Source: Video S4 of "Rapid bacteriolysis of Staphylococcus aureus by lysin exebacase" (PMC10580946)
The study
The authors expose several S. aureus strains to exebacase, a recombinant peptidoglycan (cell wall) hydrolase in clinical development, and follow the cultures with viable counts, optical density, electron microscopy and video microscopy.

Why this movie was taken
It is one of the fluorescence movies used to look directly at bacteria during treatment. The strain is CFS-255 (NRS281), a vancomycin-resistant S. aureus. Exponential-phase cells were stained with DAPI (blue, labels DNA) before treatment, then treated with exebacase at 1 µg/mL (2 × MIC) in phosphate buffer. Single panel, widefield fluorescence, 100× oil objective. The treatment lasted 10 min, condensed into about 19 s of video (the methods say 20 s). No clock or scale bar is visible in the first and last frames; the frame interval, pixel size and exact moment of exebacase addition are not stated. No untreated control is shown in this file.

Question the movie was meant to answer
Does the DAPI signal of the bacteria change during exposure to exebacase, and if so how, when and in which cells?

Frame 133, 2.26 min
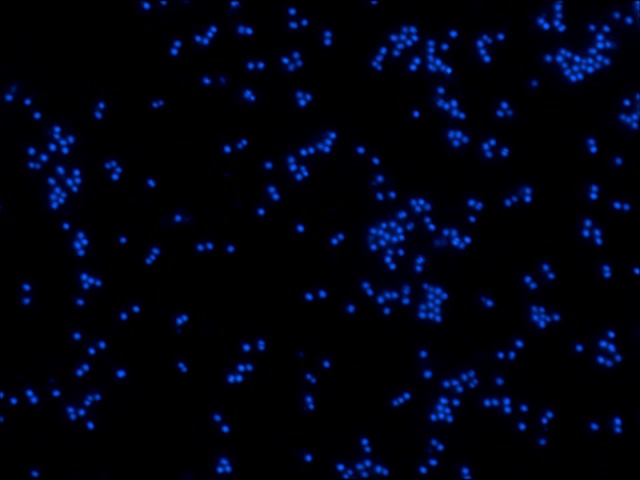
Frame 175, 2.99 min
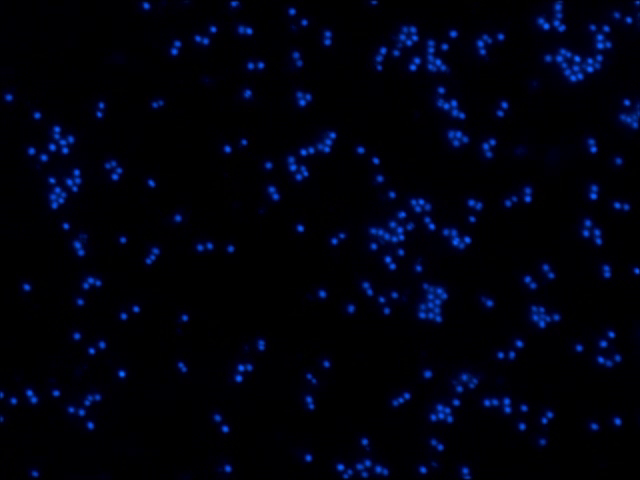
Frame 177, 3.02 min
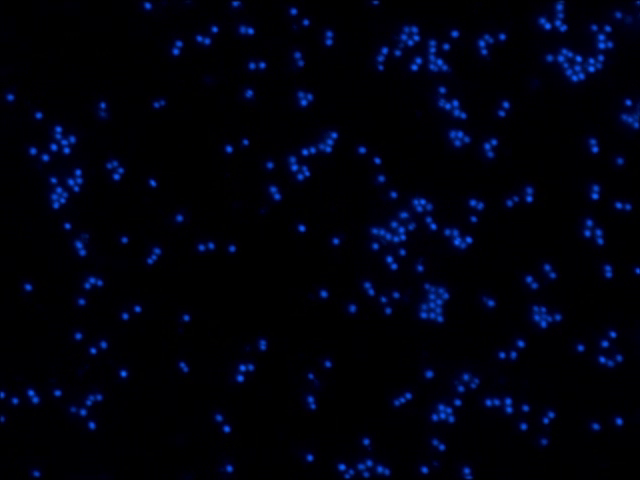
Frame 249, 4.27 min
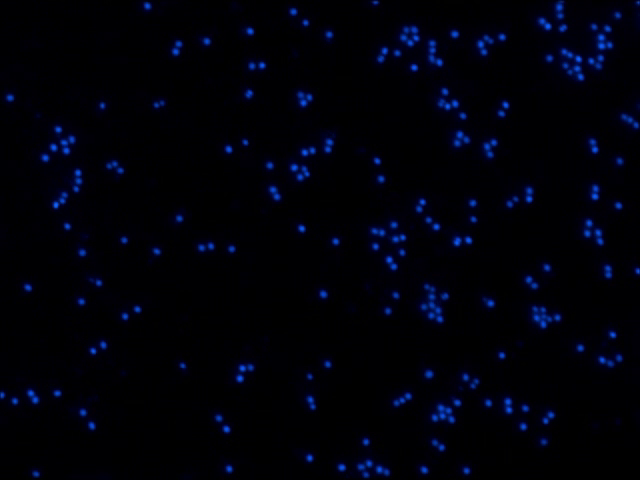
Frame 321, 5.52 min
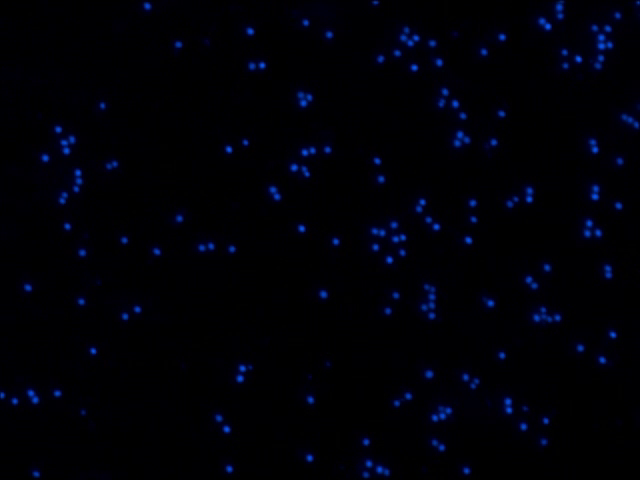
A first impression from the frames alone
Some nucleoids brighten just before they are lost. Frames: the top centre-right coccus stands out as bright at 6.28 min and has become a trace by 6.56 min; a lower-left coccus is among the brightest in the field at 2.85 min and has lost its compact nucleoid by 3.42 min; the two-lobed cell is bright at 4.57 min and dim by 4.84 min. The earlier measurement put this at about a quarter of failing nucleoids in the last 10 seconds, with none among survivors. Established: DAPI fluoresces more when bound to DNA and signal density rises with compaction. Inference: before wall failure the membrane may become leaky, letting in residual free DAPI or ions that compact the nucleoid, or the cell may swell or lift into better focus. It could be an optical precursor of lysis.

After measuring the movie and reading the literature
Stained DNA sharpens seconds before cells fail
In one movie of Staphylococcus aureus under a wall-cutting enzyme, 42 of 91 well-separated dying cells showed a DNA spot more than 10% brighter at its centre, usually narrower and with little change in total light, in the last seconds before the DNA signal was lost, compared with none of 704 matched checks on 60 surviving cells.

Two things cannot be settled here. There is no untreated DAPI movie or replicate, so the role of exebacase is untested. And the profile test meant to tell a shrinking nucleoid from a refocusing one was a draw: shrinking fitted better in 18 of 37 cells.

What is seen is firm. In S4, 313 nucleoids were lost and 100 survived. Among 91 isolated lost cells, 42 gained more than 10% in peak brightness in the last images before their light fell, and 52 narrowed by more than 2%. None of 704 matched windows from 60 isolated survivors gained as much. The same isolated cells, checked at five earlier lags, never did (0 of 45–69 cells per lag). Over the whole movie 3 of 67 isolated survivors had such an episode, against 44 of 98 isolated lost cells. The mean peak climbs 1.02, 1.03, 1.045, 1.07, 1.09 and then drops to 0.61, while mean total light stays within 1%. Not every cell does it: 20 of 91 show no lasting rise.

So the first reader was right that some nucleoids brighten first, and undercounted them. In most, 'sharpen' is the better word, since the light is redistributed. Nine of the 42 strong risers also gain more than 5% in total light, and an unknown display gamma could hide a gain of about 4%, so extra dye is not fully excluded. The named top and lower-left cocci fit; the two-lobed cell rises only 6% as one lobe fades before the other.

I favour real contraction, at about 60%. The rise does not depend on how wide a nucleoid was at first, and 28 of 90 end below the 5th percentile of intact neighbours, against 4 of 90 before. A refocusing cell remains the main rival, at about 25%.

The cause is inference. Leakage or loss of membrane potential before the wall opens would fit. In the phase movie, cells fade by about 3% in the image before bulging, with spread overlapping controls and a slight area increase, so the cell as a whole does not shrink. DAPI phototoxicity may contribute.

The source paper describes loss and ejection of DNA, and no precursor in the passages read; no figure files were available. The nearest known result is DNA condensation in MRSA after 30 min of nisin, with membrane depolarisation. What is left as new is the timing: seconds before failure, cell by cell, under a lysin, in one strain and one movie. A z-stack, a potential dye and a non-DAPI DNA label would decide it.

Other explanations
1. Focus change (cell lifting, or swelling into better focus): about 25%. For: blur model fits as well; lateral shift slightly larger (0.20 vs 0.12 px); slight area rise before bulging in S5. Against: independent of starting width; ends narrower than most intact neighbours.
2. Free DAPI entering or more fluorescence per DNA: about 10%. For: 9 of 42 strong risers gain >5% total light; if the display is gamma 2.2, light within 5 px is up 4% after survivor correction. Against: at gamma 1 it is down about 1% within 5 px and 3% within 7–9 px; 20 of 42 strong risers lose total light.
3. Neighbour light: under 3% for isolated cells (18-px limit); it may contribute in crowded cells.
4. Bleaching correction, saturation or interpolated frames: under 3%.
5. Selection by aligning on a fall: under 3%. Same cells at five earlier lags give 0 rises above 10%. A forward-looking rise >7% is followed by onset within 5 images in 79% of 175 alarm images (base rate 4.4%); but 21% of alarms are false and it flags only 31% of pre-loss images.
6. Nucleoid starting to squeeze through a hole: minority at most; elongation 1.055 to 1.068.
DAPI phototoxicity is a possible cause under any reading and cannot be separated from the lysin here.

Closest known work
Nearest opened: PMC7283504 (by keyword). Nisin depolarises and damages the membrane of MRSA, condenses DNA in all exposed cells and shrinks cells. Same organism and kind of change; differs in agent, in a 30-min endpoint, and in not being timed to lysis of each cell. Left as new: the timing, seconds before loss in single cells, under a lysin.
PMC10580946 (by keyword): same movie; DAPI loss only.
PMC10778630 and PMC8786859 (by keyword): dissipating the proton motive force makes S. aureus more susceptible to endolysin Lys11; bulk lysis, no nucleoid measurement in the passages returned.
PMC3869158 (by keyword): E. coli after hypo-osmotic shock leaks or bursts and ghosts keep DNA; no nucleoid contraction in the passages returned.
PMC6439198 (opened, no keyword match).
PMC6338858 (abstract only): LL-37 rigidifies E. coli chromosomal DNA seconds after membrane entry.

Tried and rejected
Blur against shrinkage profile test: inconclusive, 18 of 37. Free-DAPI influx as the main cause: not needed, but a small gain remains possible. Neighbour spill-over: rejected for isolated cells. Starting-width dependence: none. Whole-cell shrinkage in S5: not seen. S3: too slow and crowded. First S5 event detector mixed in clumps and was replaced. Four lost tracks had no abrupt loss and were left out. My first draft misstated the gamma figures as uncorrected and used a mixed crowded set as the 'same cells earlier' control; both are corrected here.

